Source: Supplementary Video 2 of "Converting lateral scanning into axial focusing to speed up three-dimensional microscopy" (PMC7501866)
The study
The authors build a remote-focusing system in which a laser beam scanned sideways over a stepped or tilted mirror is turned into a focus scanned along the optical axis. They apply it to axially swept light-sheet microscopy (ASLM) and to two-photon microscopy.

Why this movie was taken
It is a live-cell test of the ASLM system. MV3 cells express genetically encoded multimeric nanoparticles (GEMs), introduced with a lentiviral construct; the grey signal is GEM fluorescence. The single panel is an axial YZ view of the perinuclear region. Volumes of 13 Z planes were taken at 20 ms per image, about 3.57 volumes per second, for 200 timepoints; the printed clock runs from 0.00 to 56.21 s. Yellow circles mark software-detected particles (the caption calls them vesicles) and blue lines are cumulative tracks. A small orange-red mark in the last frame is not explained. Scale bar 1 µm.

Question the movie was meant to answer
Can individual particles be detected and followed over time in this axial view, and how do they behave?

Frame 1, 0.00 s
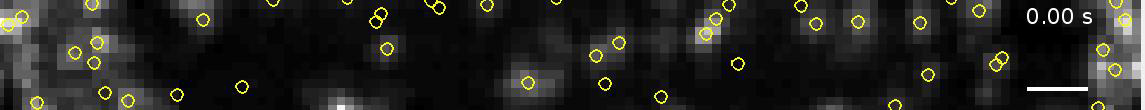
The cytoplasm of an MV3 melanoma cell is being probed near its nucleus with GEMs, particles the cell builds itself. From other work, GEMs form when a scaffold protein fused to a fluorescent protein self-assembles into a hollow shell, typically about 40 nm across. They are protein cages rather than membrane vesicles, despite the caption's wording, and have no known cellular partners. They should therefore wander by thermal motion, hindered by ribosomes, cytoskeleton and organelle membranes and stirred by motor-driven activity, so their paths report how crowded and agitated the cytoplasm is. Sampling every 0.28 s will test whether they diffuse freely, stay confined or are carried directionally, including along the optical axis.

At time zero, the particles are scattered through a slab about 2 µm deep, with dozens of detections and no tracks yet. GEM signal is concentrated at both lateral ends, with isolated puncta across a darker middle. The nucleus probably accounts for some of that dark space, since assembled GEMs are too large to pass readily through nuclear pores, but nothing here marks its envelope. The brightest spots may be several GEMs within one diffraction-limited spot, or aggregates. Some detections sit on very faint signal, so not every circle is a secure particle. Mobility cannot be judged yet.

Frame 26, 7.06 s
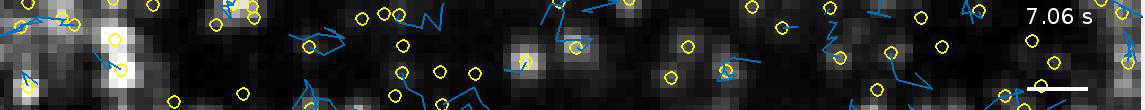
The cytoplasm is fluid enough here for GEMs to wander. Their paths are mostly short and jagged, often doubling back, with steps commonly a few tenths of a micrometre per 0.28 s sample, along depth as well as laterally. GEMs diffusing at a few tenths of a µm²/s, as modelled for 40 nm GEMs in human U2OS cells (PMC13596430), would typically step about half a micrometre. The bright signal here lasts longer from sample to sample than that predicts, closer to 0.05–0.1 µm²/s. It probably comes from slowed GEMs or clusters, while faster single GEMs would blur into the background or be hard to link. Most tracks end within seconds, through escape from the thin slab or missed links.

One particle right of centre lingers within about 1 µm for several seconds, perhaps caged by surrounding structures. Another makes a straighter lateral run of almost 2 µm by 4.80 s, but neighbours lie about one step apart, so swapped identities could mimic transport.

Bright puncta come and go, favouring moving or transiently overlapping GEMs over fixed aggregates. Clear particles in the dark middle weaken my earlier nuclear explanation; that region may be sparsely populated cytoplasm.

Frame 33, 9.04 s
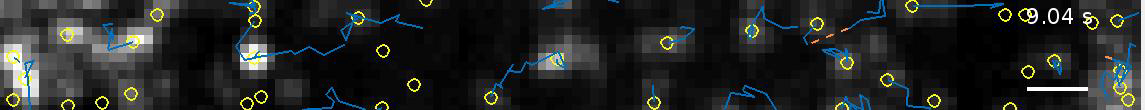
The cytoplasm lets some GEMs travel a micrometre while holding others almost in place. Right of centre, one GEM drifts about 1.2 µm sideways in roughly 1.4 s, while a neighbour stays within about 0.5 µm for the full two seconds. A GEM near the middle shifts about half a micrometre, then hovers from 7.63 s onward. Diffusion alone can produce runs and pauses this brief; transient caging by organelles or cytoskeleton is also possible.

The two longest paths do not establish transport: each joins tracks of separate detections that meet or part. The dashed orange segment probably bridges a missed detection, so motion there is inferred rather than observed.

Near the left end, the bright GEM signal stretches into a diagonal streak, shifts and dims within a second. Planes are recorded in sequence, so a GEM moving during the sweep could draw that streak. This further disfavours a fixed aggregate.

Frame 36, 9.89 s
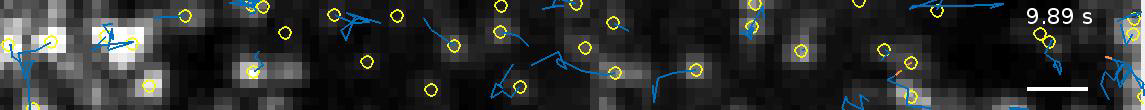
The cytoplasm is still mixing GEMs on a sub-second scale, with no shared direction. At the left end, two GEMs nearly coincide at 9.32 s, then the tracker places them about 0.7 µm apart by 9.89 s, with darker cytoplasm between them. That split favours chance overlap over a stable aggregate, although identities could have swapped at the meeting point.

Near the middle, two tracks each advance 0.8–0.9 µm in 0.85 s, one first moving mostly along depth. Diffusion at a few tenths of a µm²/s would cover such distances, so motors need not be invoked. One path links a bright spot to a much dimmer one, making that connection less secure.

Left of centre, a bright GEM stays within about 0.25 µm, perhaps transiently caged, after its former long path is dropped. Right of centre, another GEM also hovers, whereas a jittering neighbour's track ends, through escape or a missed link.

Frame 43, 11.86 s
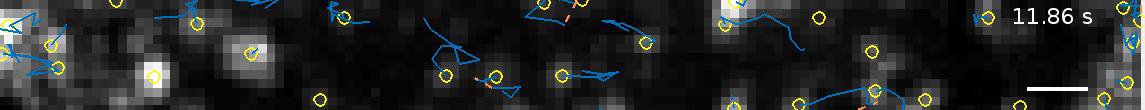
Motion of the GEMs in this cytoplasm keeps losing its direction, as expected of thermal wandering. The two middle GEMs that had each advanced almost a micrometre do not keep going: one hovers within about 0.4 µm, then steps back about 0.6 µm by 11.86 s, and the other jitters within roughly half a micrometre until its track drops. Motors carrying them processively now look less likely. Right of centre, a GEM first shifts mainly along depth, then drifts sideways, covering about 1.3 µm laterally in 1.7 s, still within diffusive reach. Its path leads to the slab's upper edge, where bright signal has gathered by 11.02 s and remains at 11.86 s, so it may have joined a slower GEM or cluster there.

The bright GEM left of centre stays within about 0.3 µm throughout. Free diffusion at a few tenths of a µm²/s would usually take it over a micrometre, so it is probably caged, or is a heavier cluster; its persistent brightness fits either.

At the left end, the bright patch clears and bright puncta reappear nearby, consistent with GEM exchange. Detections surge in dark cytoplasm around 10.5 s, then thin out, so circle counts do not measure GEM number.

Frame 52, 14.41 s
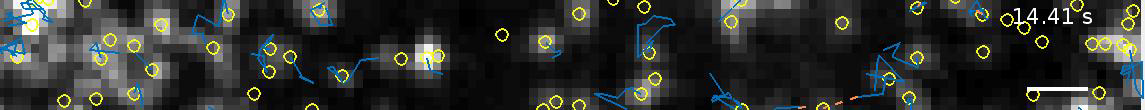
The cytoplasm lets most GEMs explore in all directions without carrying them anywhere, while one signal stays put. Right of centre, the bright signal at the slab's upper edge keeps its place within about half a micrometre through 14.41 s, varying in brightness, so a caged GEM or slow cluster, visited by passing GEMs, is likely there.

Farther right, one tracked GEM moves about 0.6 µm along depth, swings sideways, and returns close to its starting depth by 13.56 s. A neighbour nearer the middle reverses its lateral run, then turns along depth. Such folded paths, with steps within diffusive reach, argue further against motor hauling, although the first follows faint signal and swapped identities are possible.

Just left of the middle, a GEM signal hovers within about half a micrometre from 12.71 s and brightens by 14.41 s, when detections flank it. Local caging is possible, but the brightening suggests a GEM nearing focus or a second one overlapping. Its long track is nevertheless replaced by a short one, so track loss need not mean escape.

Toward the left end, a bright punctum vanishes within 0.6 s, and discrete spots give way to a broader patchy signal, probably GEMs too crowded or fast to resolve individually.

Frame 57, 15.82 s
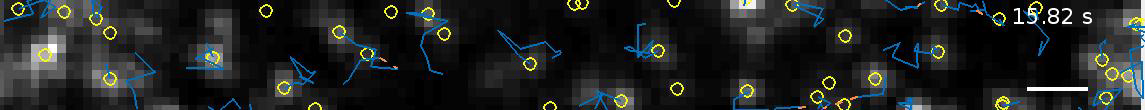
The cytoplasm keeps exchanging and remixing GEMs. The bright signal just left of the middle dims within one sample; its track then wanders about half a micrometre along depth on faint signal. Its brightness was therefore fleeting, which favours overlap or passage through focus over a caged cluster, as I had suggested.

Further left, two GEMs converge, register as one detection at 15.25 s, then separate by about 0.6 µm at 15.82 s. That looks like a chance meeting, though identities may have swapped. Near the centre, a faint GEM drifts sideways about 0.8 µm, then turns back and moves along depth, again unlike motor hauling.

Two other GEMs, central and right of centre, stay within roughly half a micrometre, perhaps hindered locally, though over a second diffusion alone could do this occasionally.

Between them, the signal held at the slab's upper edge brightens and stretches deeper at 15.25–15.54 s, then draws back to the edge by 15.82 s without leaving its place. A GEM passing beneath it, or the held GEM itself dipping into the slab, would explain this. At the left end, the patchy signal thins, leaving a distinct punctum.

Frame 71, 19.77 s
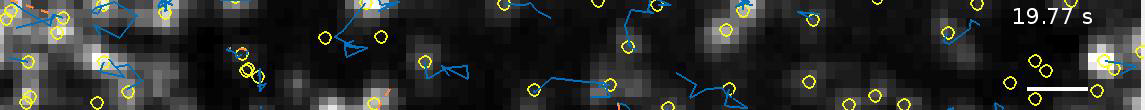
The cytoplasm is holding a few bright GEMs in place while fainter neighbours keep roaming. Right of centre, one GEM stays within about 0.3 µm from 16.38 to 17.79 s, slips to the slab's edge by 18.36 s and is gone by 19.21 s. A pocket that cages and then releases it would explain this, though brightness suggests a cluster that diffuses more slowly.

Near the middle, a GEM hovers until 17.79 s, then moves about half a micrometre, mainly along depth, and dims. Left of the middle, another travels about 0.7 µm along depth, then jitters sideways. Fainter paths near the centre cover a micrometre laterally, but detection swaps could have produced them.

The upper-edge signal right of centre dims around 16.7–17.0 s but is otherwise bright through 19.77 s, keeping its place with a compact track. It has now stayed there for almost nine seconds, far longer than free diffusion would allow, so a confined GEM or slow cluster straddling the slab boundary fits best.

At the left end, bright patches flare and clear within a second, consistent with continuing GEM exchange.

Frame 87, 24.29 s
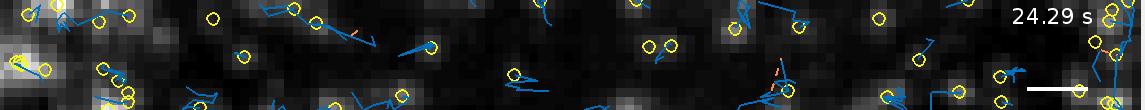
The cytoplasm keeps some GEMs confined for seconds while others cross a micrometre and return. At the upper edge right of centre, the held signal brightens and stays bright from 22.88 to 24.01 s beside a compact track, then dims by 24.29 s as the nearest detection sits about half a micrometre deeper. The sustained position supports confinement of a GEM or cluster at the boundary; the brightening could be a second GEM overlapping it or the held one moving into the slab.

Left of the middle, one tracked GEM runs about 1.5 µm sideways and up to the slab's edge, where it is bright at 23.44 s. By 24.29 s that signal is gone and its path has turned back, behaviour unlike motor hauling, although links between faint and bright signals are insecure.

At the right end, a punctum gives way to a diagonal streak lasting from 21.18 to 22.03 s, then to a compact spot that fades. Streaks may reflect motion during the sweep, but one this persistent could be several GEMs lined up along a cytoplasmic channel or boundary.

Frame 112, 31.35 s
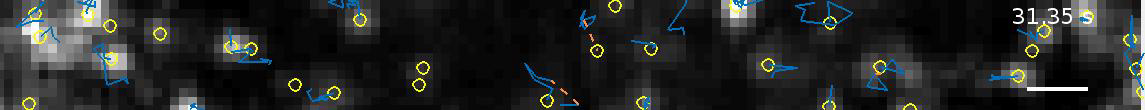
The cytoplasm keeps retaining GEMs at particular spots, but not always the same GEM. Right of centre, a signal persists within about half a micrometre throughout these seven seconds, yet one track enters from about 1 µm to its right by 25.42 s, brightening there by 26.55 s, and another comes in from the left by 27.68 s. If those links hold, some of the confinement I inferred may be a site that successive GEMs visit, such as a pocket between organelles.

The upper-edge signal keeps its position within about 0.2 µm in most samples. It is dim until 28.81 s, then stays bright from 29.09 to 31.35 s, as another GEM signal flares about a micrometre to its right. Steady position with changing brightness fits a confined GEM or cluster that others join, or that shifts in depth across the boundary. Near the centre, at the slab's lower edge, a GEM signal stays within about 0.3 µm from 26.55 to 31.35 s, another candidate for caging or a slow cluster.

Elsewhere GEMs still roam without a shared direction. The left-end patch lasts through 26.55 s, breaks into separate puncta by 27.68 s and brightens again by 31.35 s, consistent with continuing exchange.

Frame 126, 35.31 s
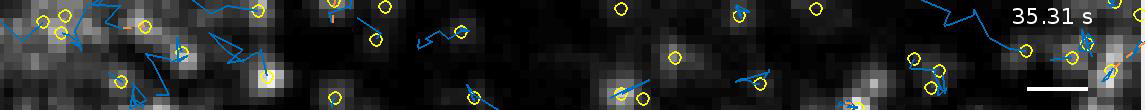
The cytoplasm is confining some GEMs briefly, even dim ones. Right of centre, a faint GEM jitters within about half a micrometre from 31.35 to 33.89 s, then its path shifts about half a micrometre sideways; if the links hold, local hindrance now seems likelier than slow diffusion of a bright cluster.

The site I proposed successive GEMs visit is dim by 34.74 s, but bright signal returns within about 0.4 µm of it by 35.31 s, again suggesting exchange. A signal about 1 µm to its right, present from 32.77 s, stays mostly within about 0.4 µm. The lower-edge signal near the centre persists and brightens by 35.31 s, slightly nearer the sparse middle, but its compact track has been replaced, so exchange is possible. At the opposite edge, the bright signal fades after 33.33 s and leaves a dim spot in the same place, so whatever was held there has lost brightness or moved deeper out of the slab, not been released sideways.

Toward the left end, a bright GEM reverses and wanders about 1 µm toward the sparse middle between 33.33 and 35.31 s. Near the right end, another track advances about 1.3 µm in those two seconds. Diffusion could do this, and its faint signal makes directed transport unproven.

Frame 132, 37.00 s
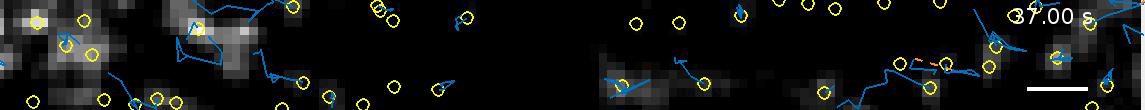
The cytoplasm turns GEMs back from their runs, as thermal wandering in a crowded space would. Near the right end, the track whose 1.3 µm advance left transport open reverses by about half a micrometre, then hovers from 35.87 s, so motor hauling now looks less likely. Right of centre, an apparent run of over 2 µm is two tracks joined end to end, much of it over faint signal.

Toward the left end, a bright GEM signal moves half a micrometre sideways, turns along depth and doubles back. By 37.00 s it divides into patches about 0.6 µm apart, so it probably held at least two overlapping GEMs. The bright GEM nearer the sparse middle dims within one sample and continues only as a faint track, perhaps leaving focus.

The lower-edge caging candidate spreads into separate detections by 36.44–36.72 s and dims, so several GEMs sharing a site now fits better than one caged particle. Near the right end, another GEM stays within 0.25 µm throughout, suggesting local hindrance.

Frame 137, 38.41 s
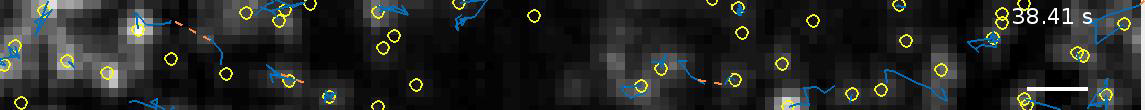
The cytoplasm lets one bright GEM wander while neighbours stay almost fixed. Toward the left end, the two overlapping signals remain separate, about 0.8 µm apart, through 37.57 s, confirming at least two GEMs. The brighter one pauses, drifts about half a micrometre sideways by 38.13 s, then reverses about 0.3 µm along depth. Its sharp turn fits diffusion; its earlier history is joined by an inferred dashed link and may belong to its partner.

Right of centre, another bright GEM shifts about 0.6 µm sideways and ends at the slab's lower edge. By contrast, a dim GEM at the upper edge and another left of the middle each stay within about 0.2 µm for all 1.4 s, well below free-diffusion reach, so local hindrance is likely. The dim one occupies the very spot that held bright signal until 33.33 s, so it may be the same confined GEM or cluster, now fainter.

The right-end GEM I called hindered keeps its site until 38.13 s, then loses its track as two detections replace it. The lower-edge site near the centre still holds several shifting spots, supporting shared occupancy.

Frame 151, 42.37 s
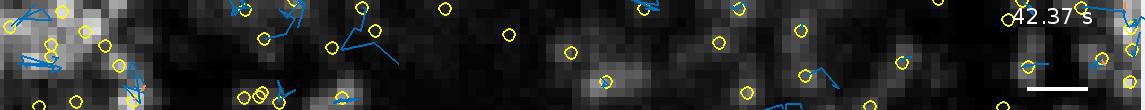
The cytoplasm is keeping some sites occupied while individual GEMs leave them. From the lower-edge site near the centre, a track moves about 0.7 µm along depth between 39.83 and 40.96 s, while another signal remains and brightens by 41.80 s. This supports shared occupancy with exchange rather than one caged particle. The remaining signal now lies about half a micrometre nearer the sparse middle than at 37 s, so the site itself is drifting or changing occupants and is not a fixed pocket.

The dim GEM at the upper edge stays within about 0.2 µm almost throughout, extending the case for local hindrance at a spot that has held signal for about thirty seconds, although its track is interrupted. The one left of the middle shifts slightly and brightens at 41.80 s on a newer track, so replacement or overlap is possible.

The bright wandering GEM toward the left end loses its signal by 38.98 s, as another flares 1.5 µm toward the middle. The tracker links that flare to a different path, so it is not evidence of a rapid run. Right of centre, the bright lower-edge GEM lingers until 39.83 s, then fades, probably leaving the slab. Left-end puncta spread into a broad patch by 42.37 s, consistent with continued mixing.

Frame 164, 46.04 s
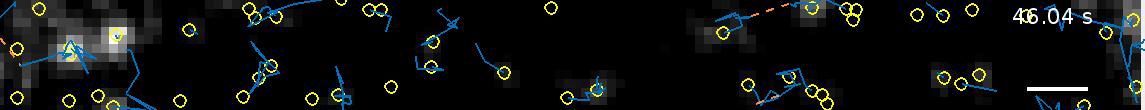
The cytoplasm keeps bringing GEMs together and parting them. Right of centre, a GEM travels about half a micrometre to the long-held upper-edge spot, meeting a neighbour there between 42.93 and 43.50 s. Their shared signal brightens, then fades by 44.91 s, so flares at such sites probably reflect overlap as well as caging.

The site near the centre stays occupied within about 0.3 µm, but its signal peaks at 42.93 s and later carries two or three detections, again favouring shared occupancy. The signal left of the middle also holds position until 43.50 s, then fades.

Elsewhere, GEMs still wander. In the sparse middle, a GEM signal makes the steadiest run so far, about 2 µm sideways from 42.37 to 44.91 s, brightens, then turns back by 45.76 s. At roughly 0.8 µm/s it is the best candidate for carried motion, but its track is interrupted near 44.6 s and diffusion can occasionally reach that far. Another toward the right shuttles back and forth within about 0.6 µm, behaviour unlike motor hauling.

At the left end, diffuse signal resolves into two bright puncta by 46.04 s, one on a new, very short track. Abrupt darkening of the whole background then suggests display rescaling, so simultaneous dimming elsewhere need not mean GEM loss.

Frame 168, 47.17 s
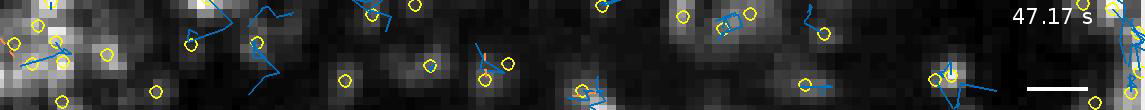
The cytoplasm keeps some GEMs turning within small pockets while others pass through. Right of centre, near the upper slab edge, one tracked GEM circles within about half a micrometre. Its signal first broadens along depth, and by 47.17 s a distinct bright spot lies beside it, so several GEMs probably share this region. A neighbour instead moves steadily deeper by about half a micrometre, within diffusive reach.

Farther right, another GEM stays within about 0.25 µm and brightens sharply at 47.17 s with a second detection beside it, consistent with local hindrance plus overlap. The lower-edge site near the centre dims, then brightens again, its track bridging a missed detection, so exchange there remains likely.

At the left end, one of the two puncta approaches its neighbour, backs away and spreads, before both give way to a patchy cluster, probably GEMs arriving. Background and faint GEM signals returned together at 46.32 s, supporting display rescaling behind the earlier darkening.

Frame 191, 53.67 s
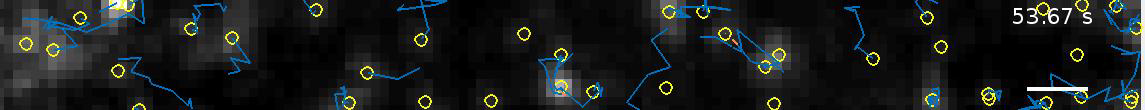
The cytoplasm is releasing GEMs from sites that had looked stable and gathering signal at new ones. The lower-edge site near the centre breaks up: after 47.17 s its signal parts into two dimmer spots that move apart, about 1.5 µm by 48.87 s, and its old place is dark by 50.28 s. Any pocket there was temporary, and the parting fits several GEMs sharing it. Farther into the sparse middle, another GEM brightens by 49.43 s, stretches along depth by 50.28 s, then is about 0.8 µm away and dimmer by 51.41 s. The pause and departure fit transient caging, but overlap could explain the flare.

Right of centre, the upper signal stays within about 0.4 µm until 51.41 s, then fades. Another about 1 µm away holds from 51.12 to 52.54 s, swings about half a micrometre toward it at 53.10 s and returns by 53.67 s.

Farther right, the sharp brightening fades within about a second. A new bright signal forms near there at the lower edge by 50.84 s and stays within about 0.3 µm until 53.38 s, the clearest local retention of this interval.

From the left end, a GEM moves about 1.3 µm diagonally toward the sparse middle between 49.43 and 52.54 s, fading on the way. Diffusion could do this; its last links are insecure.

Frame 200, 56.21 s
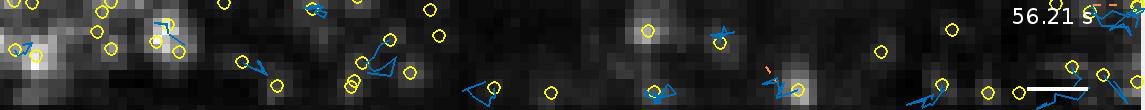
The cytoplasm ends the movie as it began, stirring GEMs without a shared direction and slowing some locally. Right of centre, the GEM signal that had swung and returned shifts about half a micrometre deeper by 54.51 s, across an inferred dashed link, then wanders within about 0.6 µm. Farther right, a faint track that had run about 1 µm along depth hovers and jitters near 55 s, again unlike motor hauling, while the bright lower-edge signal there dims but leaves weaker signal in place.

A different upper-edge signal, nearer the middle, stays within about 0.4 µm from 54.80 s and flares at 55.93 s, then dims as its track drops. A dim lower-edge GEM nearby stays within about 0.3 µm from 54.80 s, consistent with local hindrance. The bright GEM near the middle, by contrast, is lost by 54.23 s.

Toward the left end, a compact punctum at 55.36 s becomes a diagonal patch with two, then three detections, probably GEMs meeting.

Individual GEMs can therefore be followed briefly in depth. Hindered diffusion in a crowded, uneven cytoplasm explains most paths. The upper-edge signal that kept one place from about 11 to 41 s shows lasting retention without relying on links, but what held it, and any transport, remain unproven.

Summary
MV3 cells assemble GEMs, protein shells that wander thermally through a cytoplasm crowded with organelles, cytoskeleton and ribosomes. They are not membrane vesicles. From 0.00 to 56.21 s the GEMs kept moving with no shared direction. Early paths (to 7.06 s) were short and jagged, often stepping a few tenths of a micrometre per 0.28 s, along depth as well as sideways. Longer runs usually turned back or stalled, as at 11.86 and 37.00 s; even the steadiest, about 2 µm from 42.37 to 44.91 s, then reversed. Some signals were strongly retained. One at the upper edge right of centre arrived near 11 s and kept within about 0.2 µm in most samples until about 41 s, bright until 33.33 s and dim afterwards. A lower-edge signal near the centre persisted from about 26.55 s but drifted about 0.8 µm, exchanged GEMs, and split after 47.17 s. Bright puncta repeatedly merged, split and faded, fitting chance overlap and passage through the thin slab. Crowded signal persisted at the left end, while the middle stayed sparse.

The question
Partly. Individual GEMs can be detected and followed in depth, usually for up to a few seconds. Clear cases are the turning tracks at 11.86 s and the separated pair at 37.00–37.57 s. They behave mostly like hindered, diffusing particles in an uneven cytoplasm, with no convincing motor transport. Outside the crowded ends, the bright signal persists between samples about as expected at 0.05–0.1 µm²/s, slower than the few tenths modelled for GEMs in U2OS cells (PMC13596430). That rough estimate is weighted toward bright, slow particles or clusters. A GEM at a few tenths of a µm²/s would step about half a micrometre per sample, as far as the typical spacing between detections, so fast single GEMs cannot be linked securely. Each path is also drawn for only about the last 2.5 s, GEMs leave the roughly 2 µm slab, some circles sit on faint signal, and the left-end patches at 31.35 and 42.37 s cannot be resolved into single GEMs.

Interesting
1. The upper-edge signal keeps one position for about 30 s (11–41 s) while neighbours cross a micrometre in a second or two. This could be a caged or tethered GEM cluster, or GEM material taken up by a slow organelle, joined at times by passing GEMs (42.93–43.78 s). Confident of the retention, unsure of its cause. Test with a thicker volume, organelle labels, and actin or microtubule perturbation.

2. The lower-edge site near the centre (about 26.55–48 s) keeps its signal while tracks change, drifts toward the sparse middle and finally parts into two spots. Several GEMs may share a temporary, moving pocket, though loosely clustered GEMs or boundary crossings could mimic this. Low to moderate confidence. Test with sparser expression, comparing revisits with simulated diffusion.

3. GEM signal stays dense at the left end and sparse in the middle throughout, despite continual local mixing. An organelle or the nucleus above or below may exclude GEMs there. The unevenness is clear; the cause is a guess. Test with nuclear-envelope and ER markers, and a small freely diffusing fluorescent protein for comparison.

